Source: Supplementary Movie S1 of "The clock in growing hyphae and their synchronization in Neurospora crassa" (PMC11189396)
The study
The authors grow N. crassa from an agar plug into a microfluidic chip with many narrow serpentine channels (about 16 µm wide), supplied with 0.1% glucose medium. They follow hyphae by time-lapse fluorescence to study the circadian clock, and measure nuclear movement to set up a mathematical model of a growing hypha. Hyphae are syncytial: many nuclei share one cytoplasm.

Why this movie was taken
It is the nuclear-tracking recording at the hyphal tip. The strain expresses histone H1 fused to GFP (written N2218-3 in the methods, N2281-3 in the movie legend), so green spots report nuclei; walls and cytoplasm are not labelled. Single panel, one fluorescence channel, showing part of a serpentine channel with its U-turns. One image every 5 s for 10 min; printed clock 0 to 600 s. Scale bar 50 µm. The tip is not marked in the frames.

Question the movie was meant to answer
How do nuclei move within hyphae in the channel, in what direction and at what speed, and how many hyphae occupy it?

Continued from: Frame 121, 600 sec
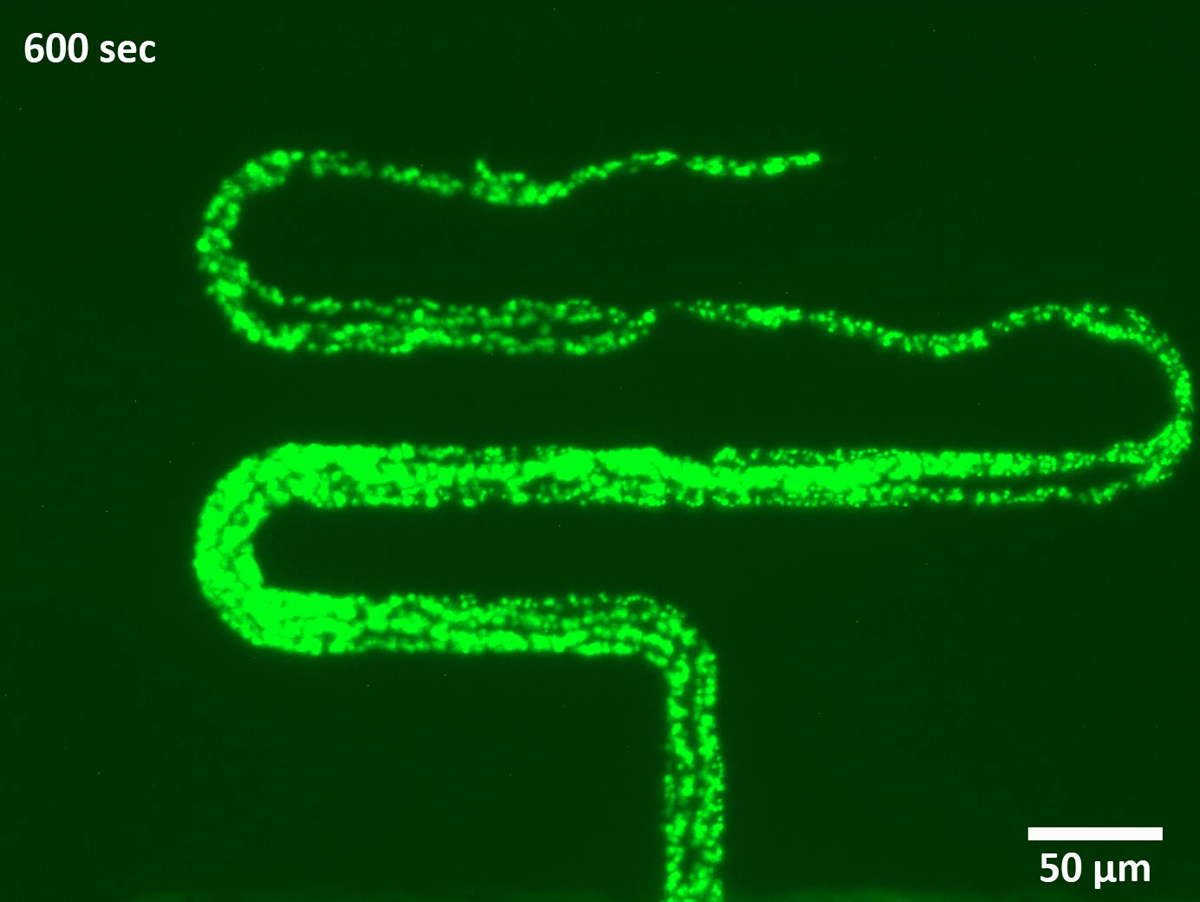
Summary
The Neurospora hypha feeds a slowly advancing front by streaming nuclei one way through a shared cytoplasm. Histone H1-GFP shows only nuclei, so walls, septa and the apex are inferred. The foremost nucleus advances about 56 µm from 0 to 600 s (5.6 µm/min), with faster spells around 85–125, 260–300 and 390–415 s and standstills near 220–240 and 510–530 s. Nuclei slip relative to one another, so these need not be growth pulses.

Behind the front, nuclei move tipward throughout, at roughly 7–12 µm/min in the slender hypha, the outer strand and the run past the bend. The inner strand beside them shows almost no net movement. In the crowded trunk, too, some files stream while their neighbours stay put. At the split, the nuclear lane narrows to about half its width; nuclei pass singly, and gaps come and go there. Some bright clumps lag and then release nuclei.

In other work on H1-labelled Neurospora in microchannels, nuclei move steadily tipward by bulk flow, keep pace with the tip and leave a nucleus-free apex (PMC4632079). Bulk flow through one open supply hypha is the likeliest mechanism here, but motors are not excluded.

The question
Largely answered for direction and speed. Net movement is toward the tip along one continuous path from the entry's streaming lane to the front. Typical speeds are 4–9 µm/min at the front, about 5 µm/min in the wider stretch just behind it, 7–12 µm/min further back, and about 15–25 µm/min in part of the trunk's streaming file. One nucleus crosses the neck at about 0.6 µm/s (230–245 s). Speeds away from the front are averages over many nuclei. Beside this path, nuclei mostly jostle in place.

The leading run probably holds one hypha, and the stretch behind the split a main hypha and a side branch with little flow. The entry holds at least two tubes, since lanes on either side of a lasting seam move differently; the trunk probably holds more, but saturation and unlabelled walls prevent a full count. Apical growth speed is not measured.

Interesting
1. The hypha near the front bows sideways by about 9 µm, gradually from about 200 s (fastest around 230–260 s) and slowing after 530 s, while nuclei stream through it; a spur of nuclei then appears on the opposite side (485 and 600 s). A young branch could be pushing against the channel wall, or the hypha could be buckling. The shift is clear, the cause a guess. Test: longer recording with wall and apical vesicle labels.

2. Supply through the neck at the split is patchy (gaps at 220, 320, 420 and 590 s). At least one gap is carried tipward with the stream (395–435 s), so uneven spacing and faster passage through a narrow neck can explain much of it without a gate. A septal pore remains possible. Test: label septa and cytoplasm, image faster, and apply osmotic shifts.

3. Adjacent tubes differ sharply in traffic: the outer strand streams while the inner barely moves. Flow may follow only the path that ends in a growing tip; stalled branches or plugged septa could silence the others. I am confident of the difference, not the cause. Test: label septal plugs and watch whether flow starts when a side branch resumes growth.

4. A bright clump in the outer strand slows near 180–230 s, then its forward part leaves at about 10 µm/min while a remnant stays. Loose tethering, crowding or slow flow near the wall are possible. Test: photoactivate single nuclei, with and without microtubule depolymerisation.

